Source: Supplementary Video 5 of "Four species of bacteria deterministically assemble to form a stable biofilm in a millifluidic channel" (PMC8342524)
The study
The authors grow four bacterial species (Bacillus thuringiensis, Pseudomonas fluorescens, Kocuria varians and Rhodocyclus sp.) in a 1 mm x 1 mm x 30 mm PDMS-and-glass channel under constant medium flow (1 mL/h, 30 °C). They film surface colonization in real time and compare all combinations of one to four species.

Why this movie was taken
It is the single-species case, with only B. thuringiensis (407 Cry-) seeded in the channel. The cells constitutively express FAST, a fluorescent reporter shown in green; brightness is used as a measure of the amount of bacteria. Single panel, 20x objective, focused on the bottom glass surface; if filmed in ordinary epifluorescence, as is usual in the study, light from the whole channel height is also collected. Six frames per hour (one every 10 min). No clock or scale bar is visible in the frames supplied. The stated field is 230 x 253 µm, but this does not match the frame proportions, so scale is uncertain.

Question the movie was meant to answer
How does B. thuringiensis on its own occupy the channel surface under flow, and how do its amount and distribution change over time?

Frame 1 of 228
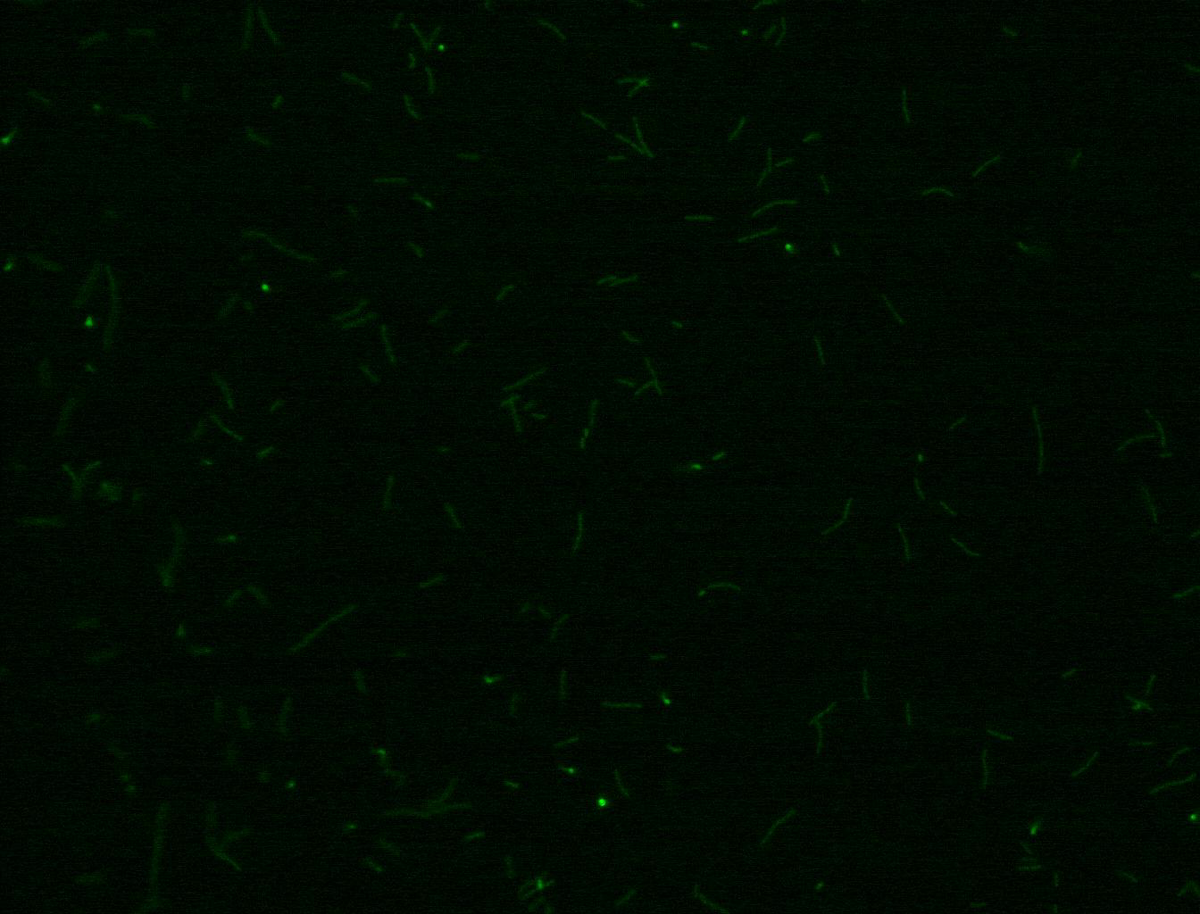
The system is a founding population of *Bacillus thuringiensis* 407 Cry-, a Gram-positive, rod-shaped, spore-forming bacterium that lacks the insecticidal crystal toxins, on the glass floor of a flow channel. The channel holds only about 30 µL, so medium at 1 mL/h replaces its contents roughly every two minutes, far faster than any bacillus divides. Free-floating cells should be washed out, and lasting occupation depends on cells that attach, multiply in place and hold their daughters. In other work, *B. cereus* group biofilms typically contain long chains of cells [PMC4935679]; these bacteria can also swim, secrete matrix or disperse. FAST fluoresces when it binds its supplied fluorogen, without needing oxygen [PMC6037777], so constitutive expression makes brightness an approximate readout of biomass. The experiment asks how this species fills the surface without competitors.

At the start, the surface is sparsely colonized: separate rods and a few longer, sometimes bent filaments, probably short chains, lie with wide bare glass between them. They point in many directions. In a closely similar protocol, cells settle for 1.5 h before the medium flow is started [PMC9307998], so flow may not be acting on them yet. A few cells touch or cross, but no microcolonies have formed. The compact bright spots may be rods attached by one pole and seen end-on; spores are possible but cannot be identified here.

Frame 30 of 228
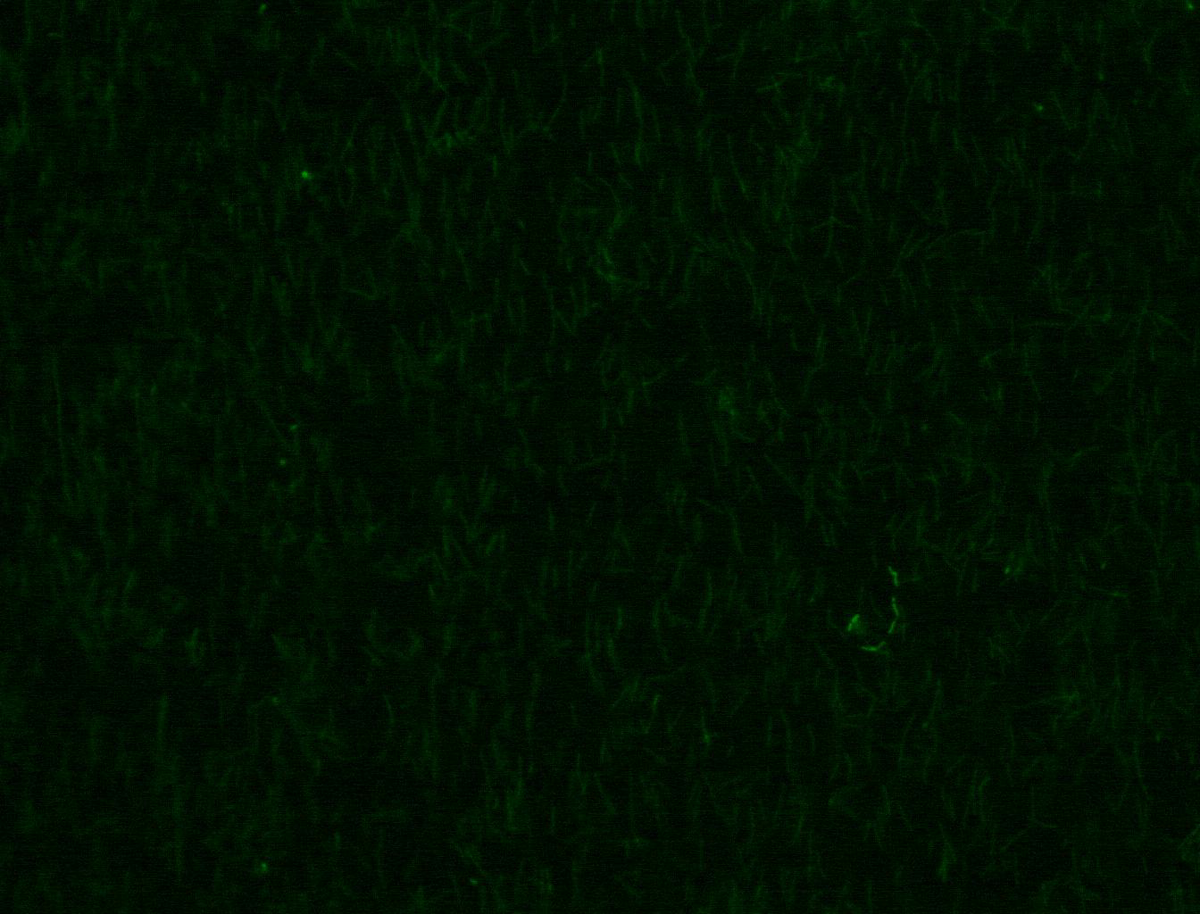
The founders have multiplied into a nearly field-wide, loose carpet, and most of that filling took about two and a half hours. Within the first 50 minutes, rods lengthened and side-by-side clusters grew where founders had sat, so division in place contributed strongly; cells arriving from elsewhere may have added to it. Individual rods also look dimmer than the founders. Most of that dimming came within half an hour, before the population had doubled, so dilution of FAST by division is not the whole cause; bleaching, focus or less bound fluorogen may add to it, and brightness may understate the gain in cells.

After that, the population reorganizes more than it fills. The first clusters lose their outlines, and from about two hours on most rods have a different arrangement every ten minutes, so many are only loosely held or are being exchanged. Over the last two hours or so, short, jumbled rods give way to longer rods or chains sharing one dominant axis, with gaps still between them. Crowding alone usually gives patches of differing orientation, so the common axis suggests shear on partly tethered cells, although flow direction is not shown. Cover no longer rises clearly, perhaps because detachment now offsets division. One unusually bright tangle may be a recently lodged clump.

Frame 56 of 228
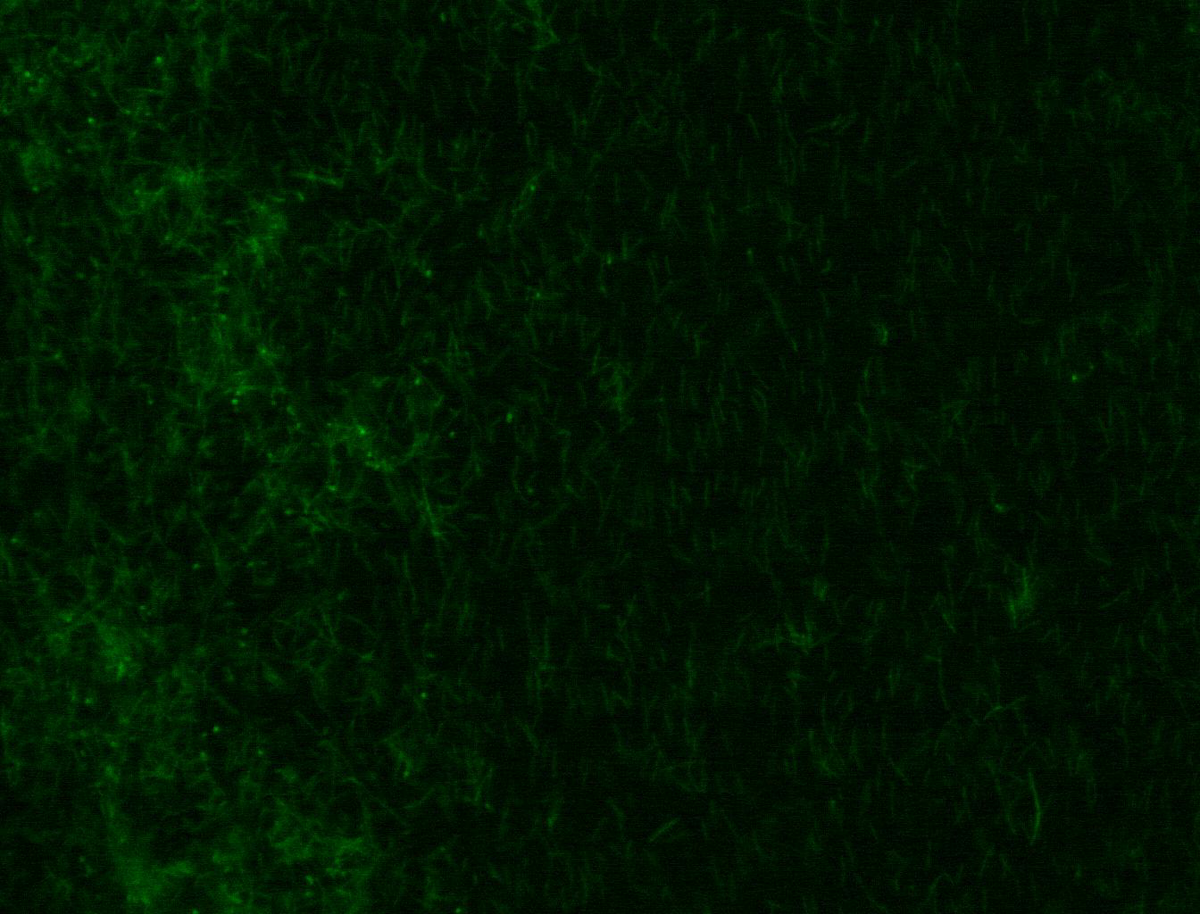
The population has split into two states: a tangled, three-dimensional biofilm is building along one side of the field, while the rest stays a thin, aligned carpet. For the first two hours or so, cells gather only into small, short-lived clumps. Then the clumps thicken and merge, mostly in the last 90 minutes, until they occupy roughly a third of the field. FAST signal rises strongly there, consistent with stacked cells, although higher signal per cell could contribute.

In this zone, chains cross and bend in many directions, so entanglement, probably helped by matrix, now seems to outweigh the alignment seen elsewhere. The dense spots shift and reshape rather than expanding from fixed centres, suggesting that captured or rearranging chains add to local division. Gentler shear near a channel wall could explain the one-sided start, but no wall is visible.

The earlier bright tangle opened into a ring and then vanished, showing that early attachment can be temporary.

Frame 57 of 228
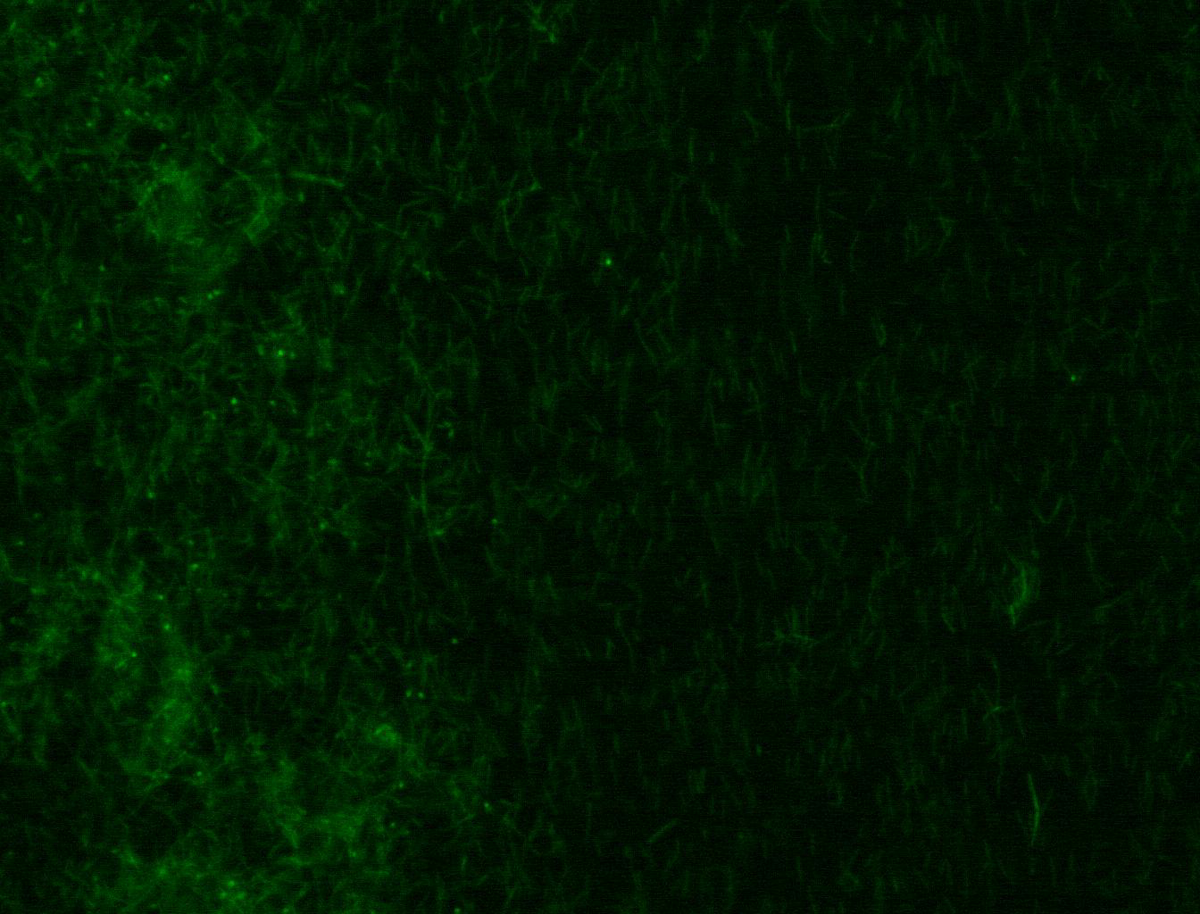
The thickened zone is remodelling and gaining material together. In ten minutes the dense knot at its inner edge, nearest the carpet, loosens into dispersed chains, while lower on the same side a compact spot gives way to a larger, elongated band. Near the top, another cluster now includes an arc of chains around a dim centre. The zone's overall extent hardly changes, but its FAST signal above the carpet level rises by about a third. Division alone would hardly add that much, or move it between clumps, so quickly. Chains are probably sliding, folding or swaying in flow while partly anchored, with net capture adding to growth.

The carpet is mobile too. Most of its rods and chains lie in new arrangements after ten minutes, while a long, isolated chain and a small curved bundle on the opposite side stay exactly in place, so field drift cannot explain the change. Firm anchorage therefore belongs to a minority of surface cells; the rest slide, pivot or are replaced. What sets the thick zone apart is probably that chains leaving one clump are caught by another. Whether material was gained from upstream or only shifted in depth cannot be told from one plane.

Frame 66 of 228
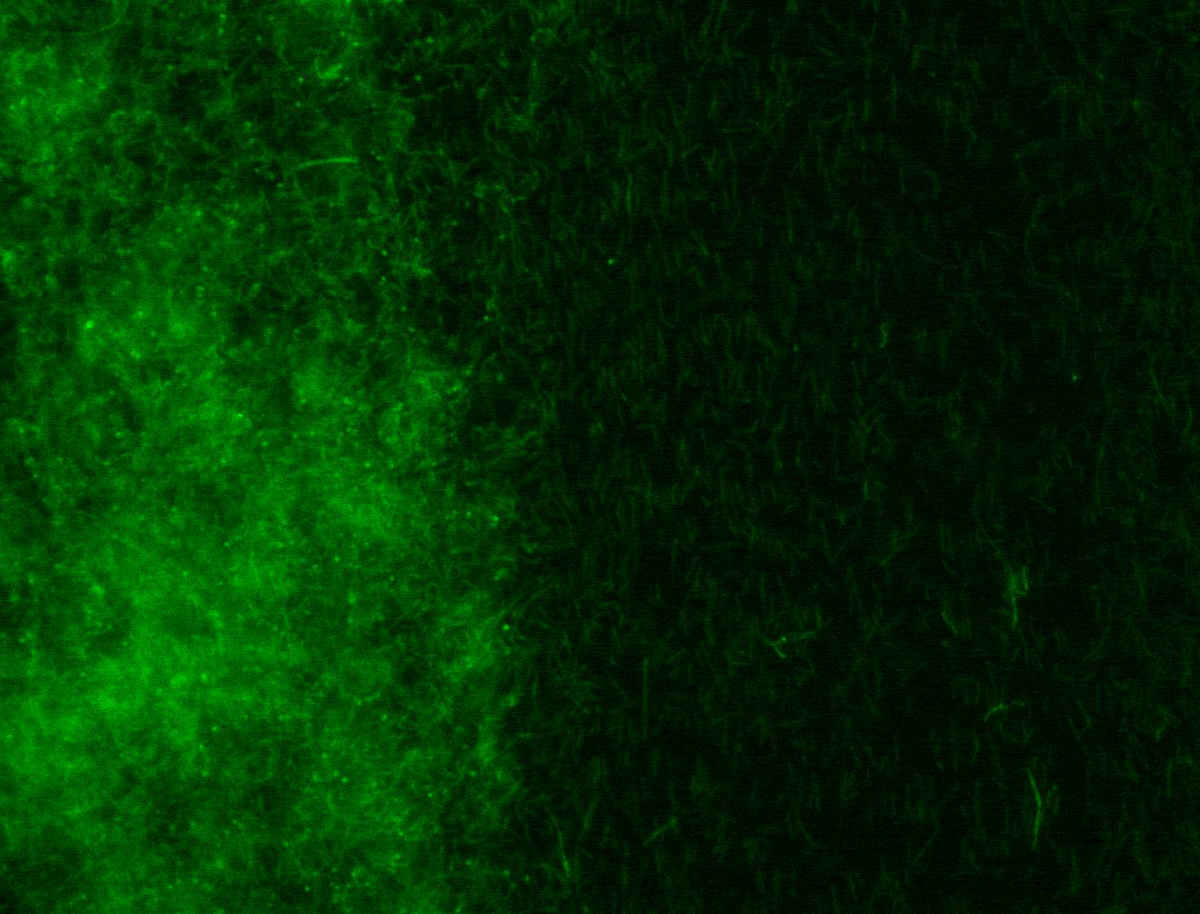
The biofilm zone keeps accumulating, and it gains depth far more than ground. Over 90 minutes its FAST signal above the carpet level rises about fourfold, somewhat faster in the last 50 minutes or so, as shifting clumps merge into a nearly continuous mass with a diffuse glow, suggesting cells stacked above the focal plane. Two or three divisions, plausible for *B. thuringiensis* in fresh medium at 30 °C, could supply much of this gain if daughters are retained; capture of drifting chains may add to it.

The neighbouring carpet stays thin and hardly brighter, and its long anchored chain persists. Carpet cells probably lose their progeny to flow while the tangle traps its own, though slower carpet growth is also possible.

The mass stops at a fairly straight front that barely advances and runs roughly parallel to the carpet's axis. This strengthens the idea that a shear gradient across the channel limits spread. Toward the top, the zone remains patchier, so consolidation is uneven along its length.

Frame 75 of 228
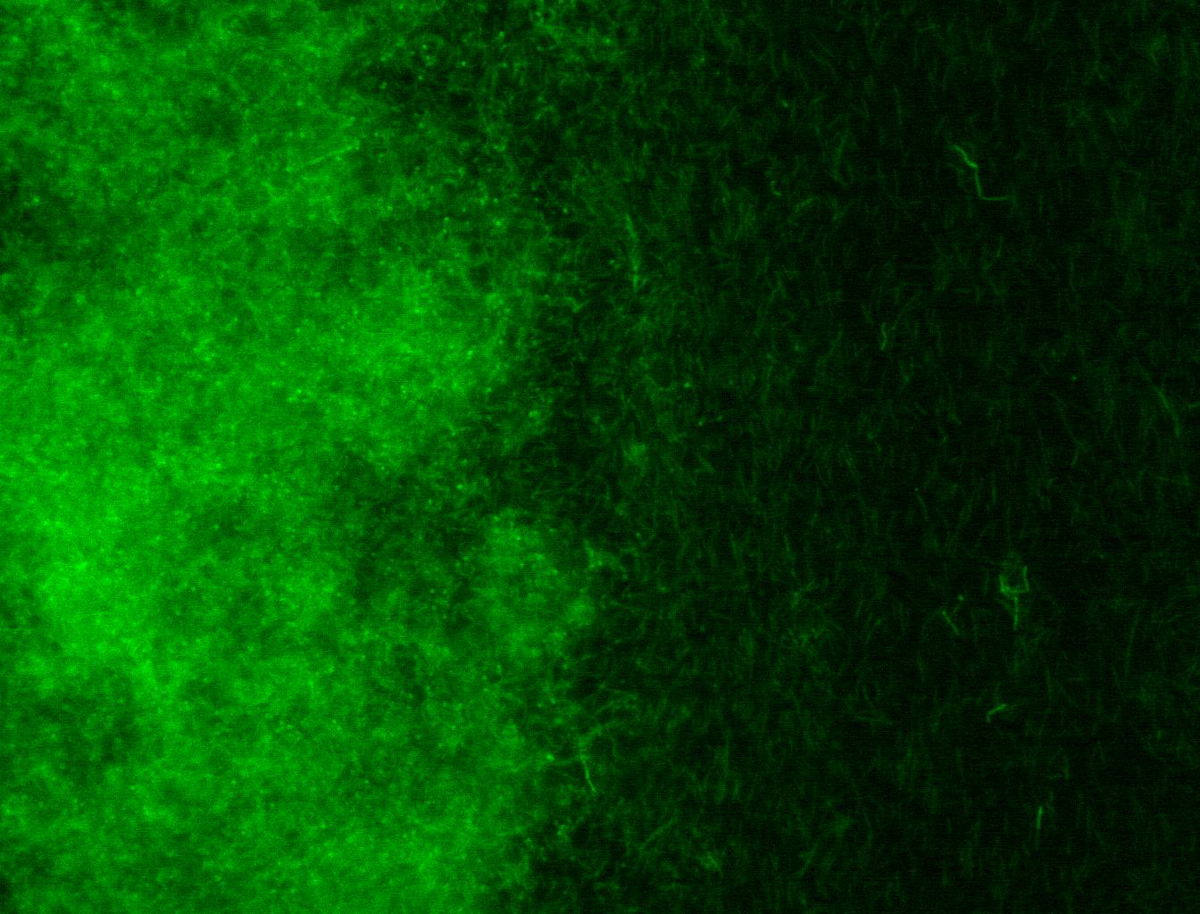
The biofilm is consolidating and beginning to press into the carpet, though its signal now rises more gently than in the previous 90 minutes. The patchy upper part fills in, and the FAST glow becomes more continuous and hides individual chains, consistent with further stacking above the glass. Slower net gain probably means that shedding offsets more of the division, or that buried cells have less nutrient or oxygen; limited fluorogen access could also hold brightness down.

The front is no longer straight: late in the interval, one lobe bulges outward while a thinner gap opens behind it. Such rapid reshaping again suggests that loosely bound chains are moving or being lost, alongside growth. Ahead of the front, a strip of carpet becomes denser, probably by trapping chains or retaining daughters, so the shear limit I proposed would be gradual, not a fixed barrier.

The farther carpet remains thin but exchanges cells: a kinked chain appears and stays, while a long-held forked chain abruptly shortens, probably by breaking or partly detaching.

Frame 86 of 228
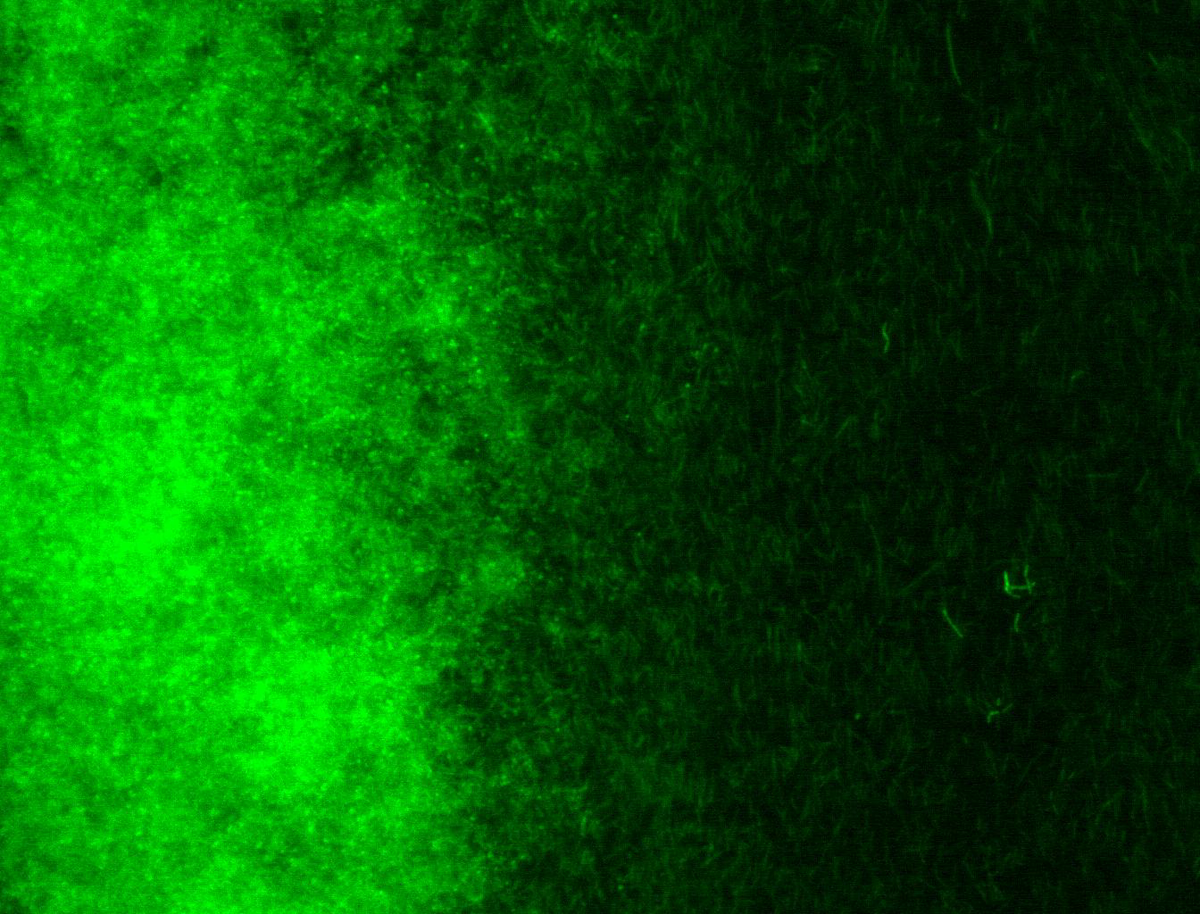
The biofilm keeps gaining biomass in its interior, but along the middle and lower front it does not hold the ground it seemed to be taking. The lobe that bulged from the front merges back within about 20 minutes. The edge then shifts back and forth and ends withdrawn along its middle and lower parts, while the upper edge gains a little, so my earlier reading of a push into the carpet was too strong. Loosely held chains at this margin are probably being sheared off or drawn back about as fast as they accumulate.

Behind it, FAST signal rises only slightly for roughly 40 minutes, then climbs faster as two dense cores build, consistent with deeper stacking where chains are sheltered and best entangled. The gain remains modest for nearly two hours of possible division, suggesting slower growth or continued loss, although the brightest areas approach the display limit. More FAST signal per cell could also contribute.

The far carpet stays thin. The kinked chain I described as staying is gone within 40 minutes. The forked chain that had shortened breaks into small pieces and is lost by the end, whereas a separate branched cluster keeps its site but loses its trailing stem, so individual anchorage varies widely.

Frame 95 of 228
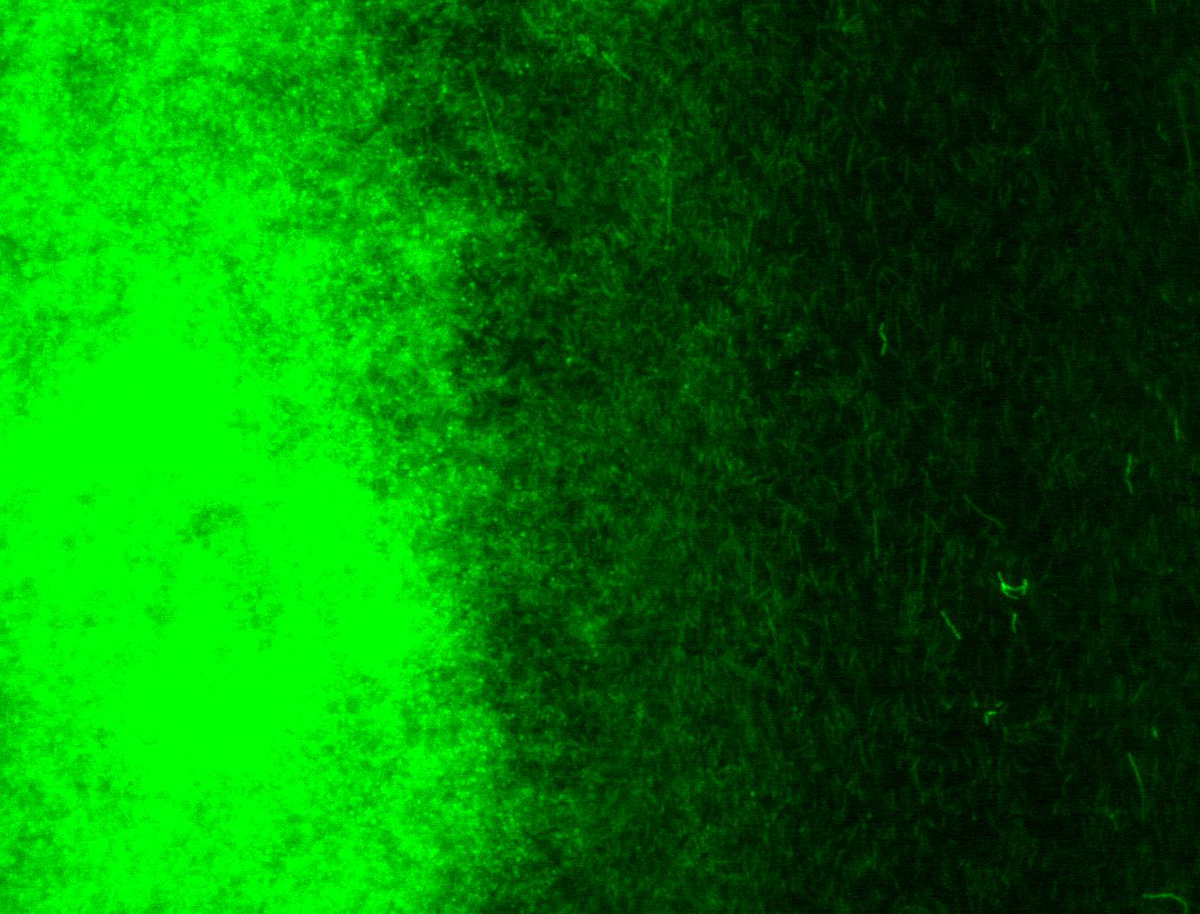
The biofilm continues the faster accumulation that resumed about an hour before this interval, now building outward from cores that largely hold their place. The core nearest the sheltered side enlarges steadily from its earlier site. The lower mass shifts at first, with a second core forming close to the front. Within about an hour they begin to join, ending as one nearly continuous mass around a small, persistent dim gap. Stable cores suggest that chains are now better bound, probably by entanglement and matrix, so more daughters stay where they form. This sustained gain argues against the lasting nutrient or oxygen limit I considered earlier. FAST brightness is clipped in the cores, so further stacking there can no longer be measured.

The front hardly moves, so retention still favours depth over spread. The far carpet stays thin: the branched cluster persists, two long chains are lost and several others appear toward the far edge, consistent with continued attachment and release.

